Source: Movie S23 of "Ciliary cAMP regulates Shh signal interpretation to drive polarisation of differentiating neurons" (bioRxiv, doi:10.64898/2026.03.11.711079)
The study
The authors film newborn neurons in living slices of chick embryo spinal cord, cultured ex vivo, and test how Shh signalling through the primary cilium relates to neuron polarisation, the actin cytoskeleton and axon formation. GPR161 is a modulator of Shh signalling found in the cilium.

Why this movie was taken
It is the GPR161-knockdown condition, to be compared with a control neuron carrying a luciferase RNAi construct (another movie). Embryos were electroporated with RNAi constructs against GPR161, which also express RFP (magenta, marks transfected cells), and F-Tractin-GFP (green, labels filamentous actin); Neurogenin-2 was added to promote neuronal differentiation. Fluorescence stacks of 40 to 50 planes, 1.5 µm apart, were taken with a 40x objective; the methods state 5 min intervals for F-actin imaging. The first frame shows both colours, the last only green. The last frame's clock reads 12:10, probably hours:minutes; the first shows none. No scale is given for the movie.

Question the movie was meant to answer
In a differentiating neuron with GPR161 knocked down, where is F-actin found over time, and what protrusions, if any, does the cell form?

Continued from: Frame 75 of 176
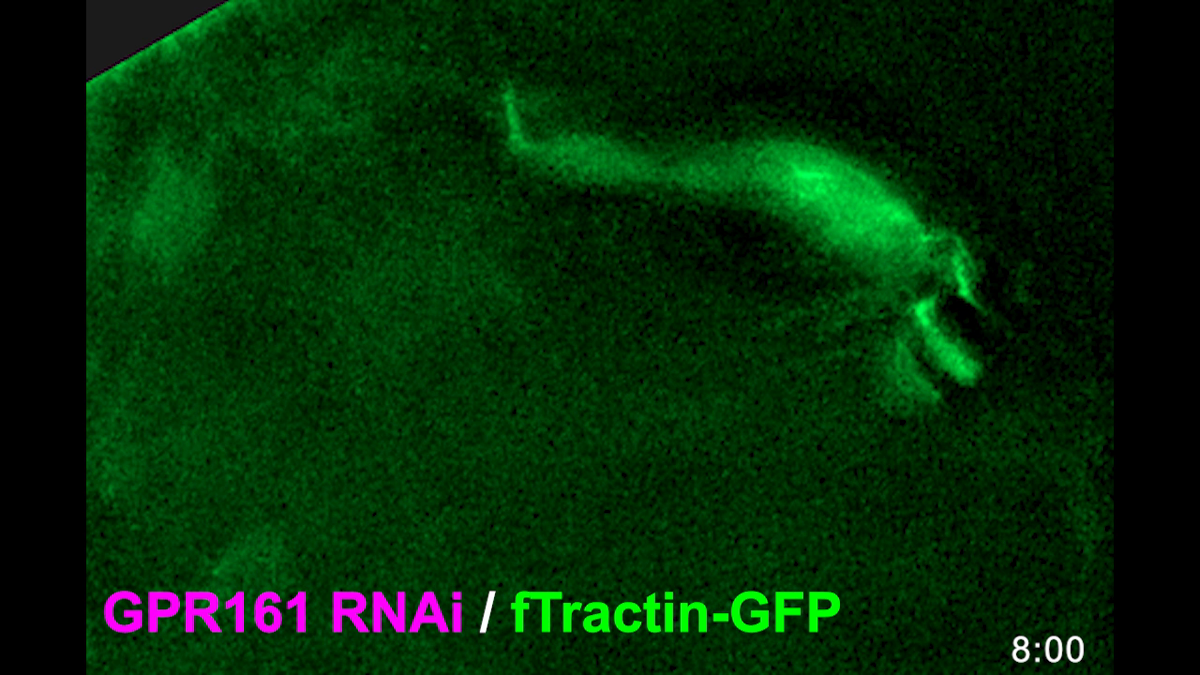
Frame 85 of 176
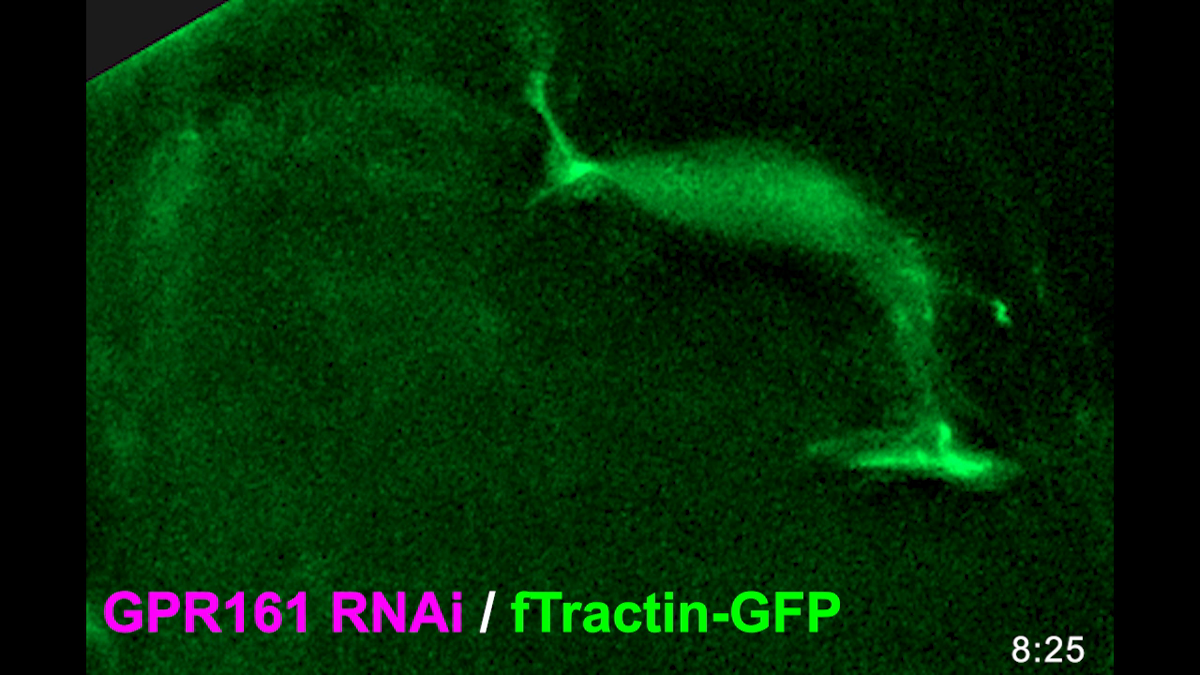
The neuron turns and resolves its forked leading end into a single process with a compact growth cone-like tip. By 8:05 the splayed arm has widened into a lamella-like sheet, which throws out opposing prongs at 8:10. At 8:15 F-actin gathers in a multi-pronged end farther out, still joined to the soma by two strands. These lie side by side at 8:20 and appear as one shaft by 8:25, having merged or because one withdrew. The shaft bends sharply away from the soma's axis and ends in a transverse F-actin bar. The outer prong thins to an isolated fragment, probably a pruned branch.

The rear is drawn forward from 8:15, absorbing much of the trailing process, while a long fibre still runs from its F-actin focus, probably holding adhesion. The soma's widest part shifts back as the new shaft lengthens, so this phase is tip extension rather than further translocation. A nascent axon therefore remains possible, as does a re-aimed leading process.

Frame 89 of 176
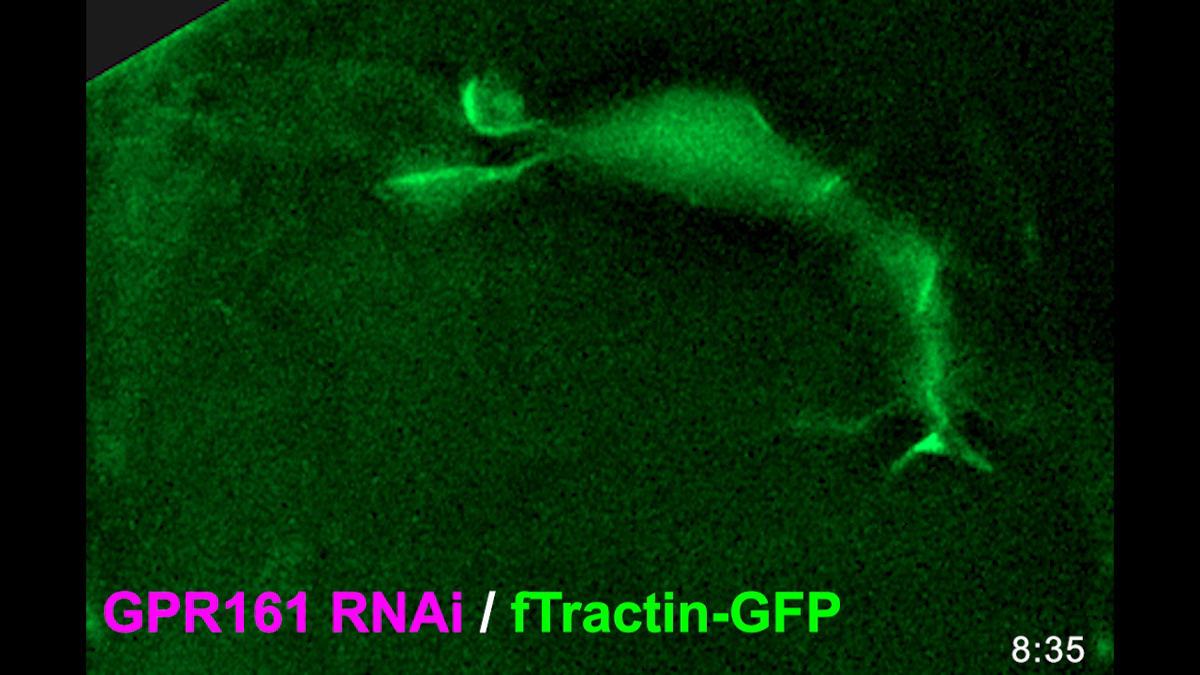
The neuron re-opens protrusion at its rear while its leading end simplifies, so it is now exploring from both poles. At 8:30 the long rear fibre is reduced to a faint patch, as the rear F-actin focus spreads along the soma's edge and its short spur lengthens. By 8:35 the focus has dispersed into two processes, one with a tapered, lamella-like end, the other with a ring-like F-actin end. The ring could be a curled or ruffling tip, or recoil of the released fibre. The soma's bulk moves rearward beyond the slight drift of a faint neighbouring structure, so forward translocation is not continuing.

The transverse bar at the leading end breaks into prongs, then becomes a small fork with a fading side filament, and the tip gains no ground. F-actin instead appears as a streak in the shaft and a short band at its junction with the soma. This probably reflects local actin reassembly, though redistribution from the shrinking bar is possible. My earlier picture of the rear as mainly a holding attachment was too narrow, and neither pole is yet clearly the axon.

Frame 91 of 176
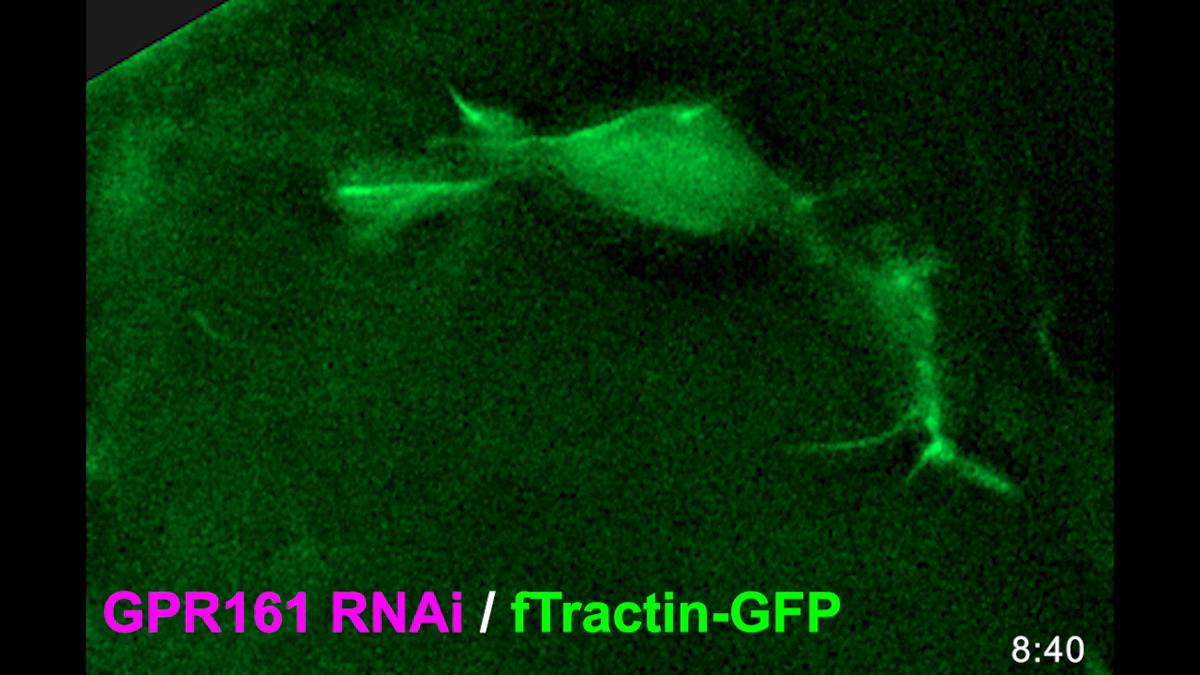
The neuron draws its cytoplasm back into a compact soma while extending processes at both poles. In one five-minute interval, the front of the soma pulls back into a lemon shape, leaving a thin, dim neck before a wider swelling in the shaft. Cortical contraction probably contributes, though myosin is unlabelled. The F-actin band at the junction becomes a small focus with a fine lateral filament, and the shaft streak gives way to a diffuse patch with a focus and short spurs, consistent with local turnover.

At the leading end, one prong lengthens as its partner shortens, and the side filament sharpens: selective growth within the fork rather than wholesale advance. At the rear, the ring opens into a spike on a small lamella-like base, favouring a curled or ruffling tip over fibre recoil. Its companion gains a straight F-actin bundle edging a fan and extends beyond the tissue drift. Both poles remain exploratory, so neither is clearly the axon.

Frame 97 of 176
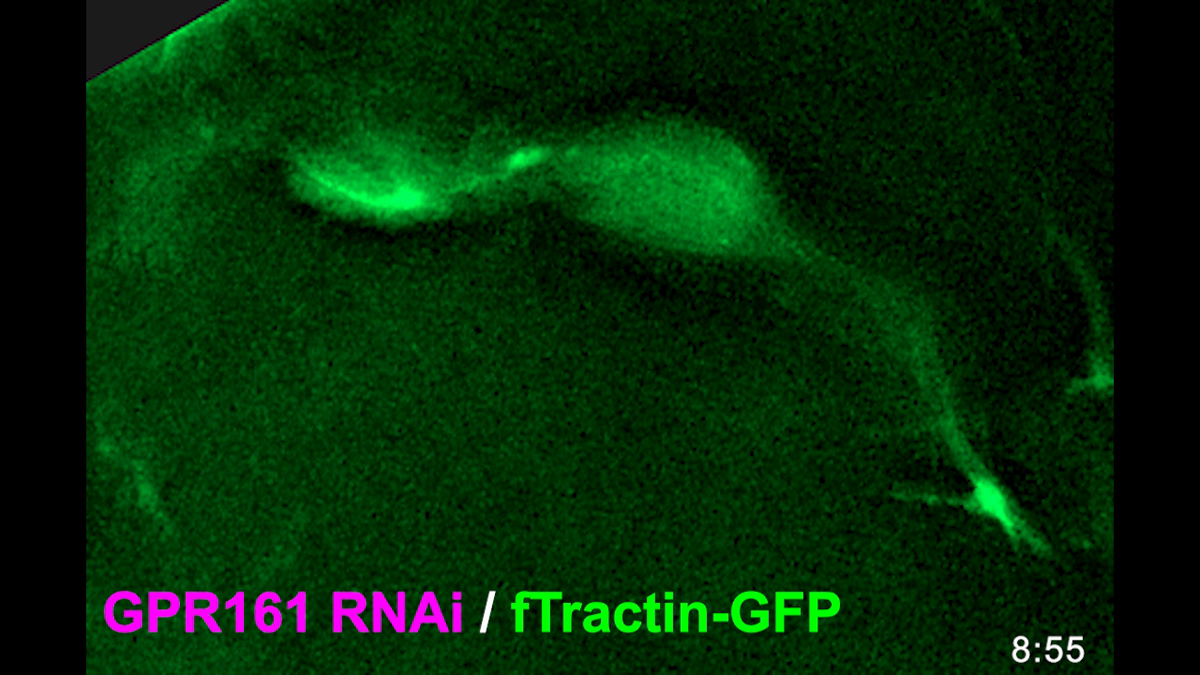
The neuron stretches into a bipolar form, with an F-actin-rich, growth cone-like end at each pole and a soma that stays almost in place. The two ends move in opposite directions, so tissue drift cannot explain both.

At the leading end, the longer prong thickens as the side filament fades by 8:45. By 8:50 dense F-actin fills a stubby wedge, which compacts by 8:55 into a focus with a forward point and a new lateral spike. The tip advances, while the shaft loses its swelling and spurs and becomes smooth. This resembles consolidation behind a growth cone, probably with microtubule entry, though these are unlabelled. A streak along the soma's front edge at 8:45 is gone five minutes later, so cortical F-actin remains transient.

At the rear, the fan condenses into a dense cone, then reopens as a lamella-like end. The second process becomes a straight bundle, then a short focus on the single strand leading to that cone, having merged or withdrawn. Each pole has simplified, but neither has won.

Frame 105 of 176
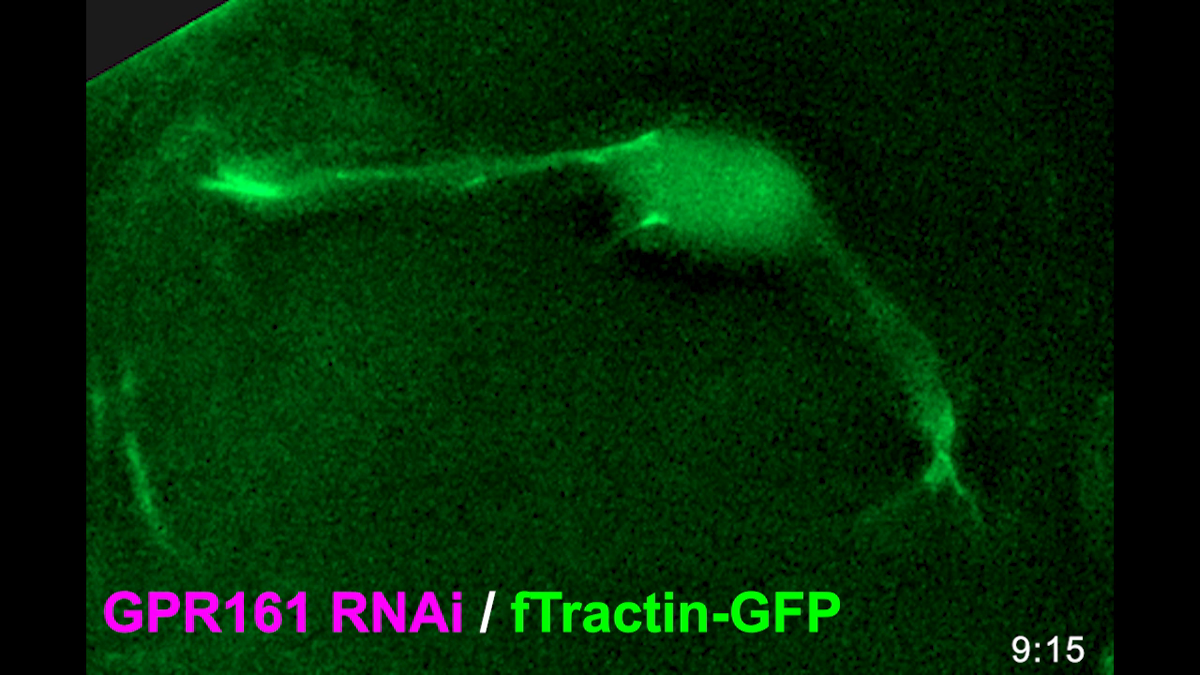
The balance between the two poles tips towards the former rear, which extends a long process while the former leading end loses ground. By 9:05 the rear growth cone-like end has broadened and moved outward, and at 9:10 its single curved bundle has become separate bundles within a fan. By 9:15 F-actin is packed into a compact tip on a long, thin shaft. The tip travels well beyond the slight drift of a neighbouring structure; the soma shifting the other way, mainly after 9:10, adds further length. This fits advance followed by consolidation, making this process a stronger axon candidate, though a trailing process being drawn out could contribute.

The opposite end loses its forward point by 9:05, keeps a long lateral spike, collapses to one bright focus at 9:10, then re-forks nearer the soma. Thus its earlier consolidation was not lasting.

F-actin brightens along the soma's front edge at 9:05, then disappears as foci form at the rear junction and flank by 9:10. The flank focus bears a fine filament at 9:15, probably a filopodium or retraction fibre.

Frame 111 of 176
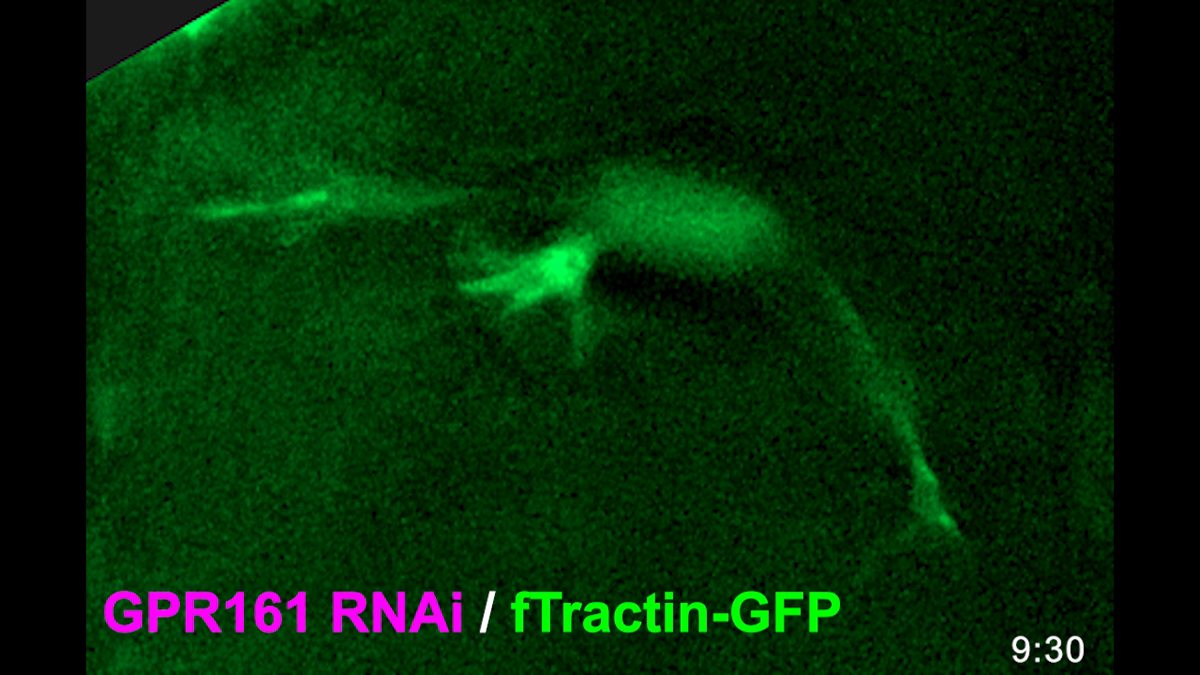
The neuron opens a third site of growth on its soma flank, which becomes its largest F-actin accumulation outside the long process by 9:25 and its largest of any process by 9:30. The flank focus already present at 9:10 to 9:15 becomes the site of a blunt, finger-like process by 9:20. By 9:25 dense F-actin fills the process base, and by 9:30 it forms a hub with several diverging prongs, resembling a growth cone sitting almost directly on the soma. This favours the earlier fine filament being a filopodium rather than a retraction fibre. Local actin nucleation probably drives the outgrowth. The soma and the long process dim meanwhile, so redistribution could contribute, though the soma may also be leaving focus.

The long process still holds much of the F-actin, and its tip stays in place without advancing. Its bright junction with the soma fades by 9:20, its distal F-actin thins by 9:30 with a focus farther back, and its proximal shaft becomes hard to trace, through thinning or defocus. My ranking of it as the stronger axon candidate was therefore premature. The opposite end keeps its fork until 9:25, then narrows to a small foot. The neuron is still choosing among competing protrusions, with no stable winner.

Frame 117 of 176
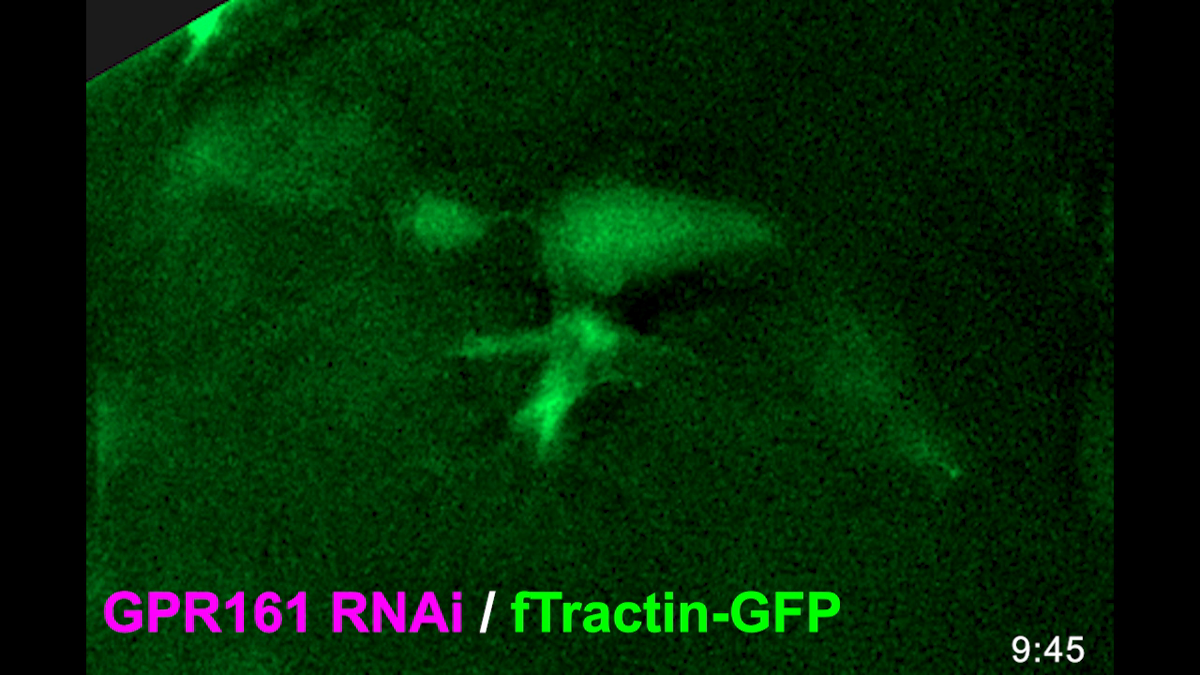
The neuron puts its growth into the flank protrusion while both older processes weaken. By 9:40 the F-actin hub has moved away from the soma on a broad neck, which is thinner by 9:45, so it now resembles a growth cone on a short shaft. Its bright lateral prongs reduce to one thin prong. The initially faint prong pointing away from the soma lengthens, opens into a ragged, lamella-like end at 9:40, then becomes the brightest F-actin site, with a forked tip. This suggests steering by selective actin assembly, though bundle compaction could also brighten it.

The long process withdraws its tip quickly by 9:35, then more slowly, ending as a blunt swelling that resembles a retraction bulb, joined by a barely visible strand. The process ending in the small foot gathers F-actin there until 9:40, then dims, through disassembly or defocus.

This looks like competition between processes, making the flank outgrowth the strongest axon candidate now, although earlier leaders reversed.

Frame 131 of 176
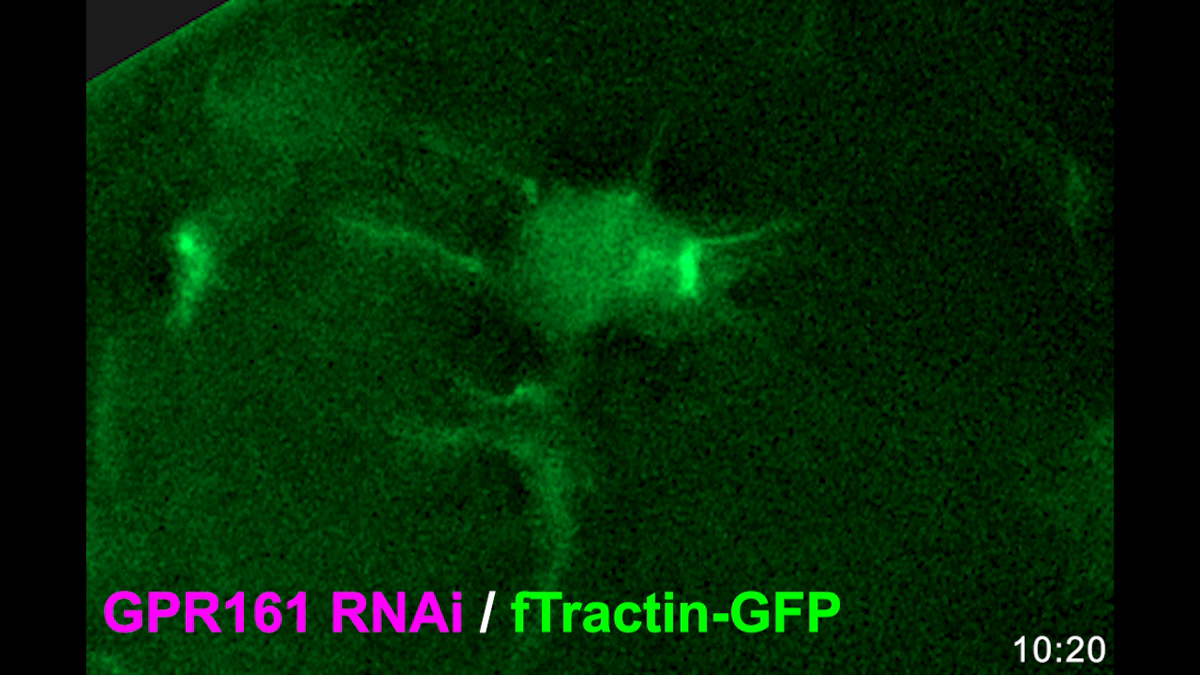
The neuron retracts its two older processes and then rebuilds F-actin at both ends of its soma, while the flank outgrowth lengthens and dims. By 9:55 the blunt swelling and the process with the small foot are lost from view, consistent with retraction, though defocus could contribute. Two straight filopodia-like spikes now arise from the soma's corner nearest the lost swelling.

The flank process puts out a thin shaft by 9:55, beyond a bright F-actin focus that spreads into a branched bar, then fades by 10:15. The shaft persists at 10:20, so this could be consolidation into an axon, but its faint link to the soma leaves withdrawal possible.

From 10:05 F-actin condenses at the soma's blunted former leading pole. By 10:20 it forms a dense bar bearing a long spike and faint splayed filaments, probably renewed local nucleation. The soma rounds, perhaps under cortical tension. The flank process remains the best axon candidate, but it has not silenced its rivals. A separate F-actin patch beyond the opposite pole has no traceable link.

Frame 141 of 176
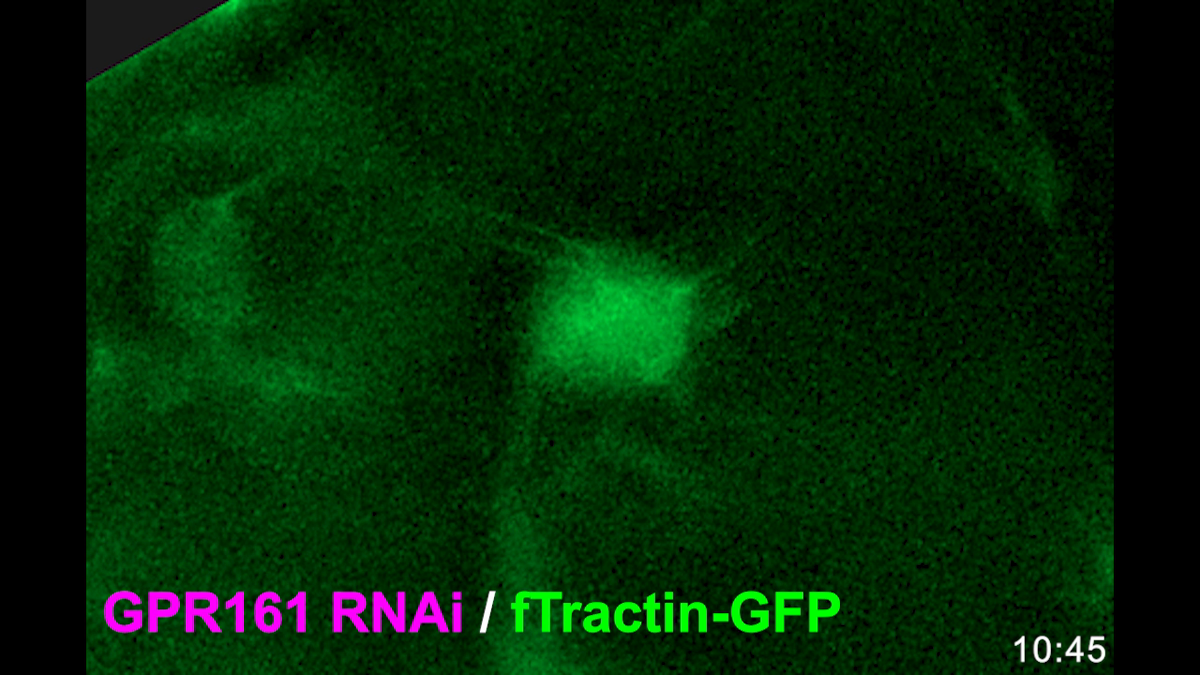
The neuron dismantles the actin-rich front it had just rebuilt and gathers into a compact soma nearer its flank process, which meanwhile reaches the edge of the field. By 10:25 the dense F-actin bar has splintered into foci and splayed prongs, which broaden into a blunt, striped bulge at 10:30. By 10:35 that bulge has gone, leaving only a faint, lamella-like haze beside the soma. Branched-network turnover would explain this brief burst, which did not mature into a process.

The soma then becomes four-sided and more evenly labelled, shifting towards the flank process much farther than the neighbouring structures drift. Thin corner spikes persist but fade by 10:45, so tension along the remaining attachments may shape it.

The flank process loses its branched bar and at 10:25 to 10:30 opens distally into a triangular, growth cone-like end with a pointed prong. By 10:35 this has become a broad shaft, brightest far from the soma. From 10:40 F-Tractin signal lies at the field edge where the shaft leaves view, and a faint link to the soma is visible again. This favours a maintained and perhaps extending process over withdrawal, but its tip can no longer be followed, and part of the distal signal could belong to a neighbour. The separate patch now resembles another cell body with its own spike.

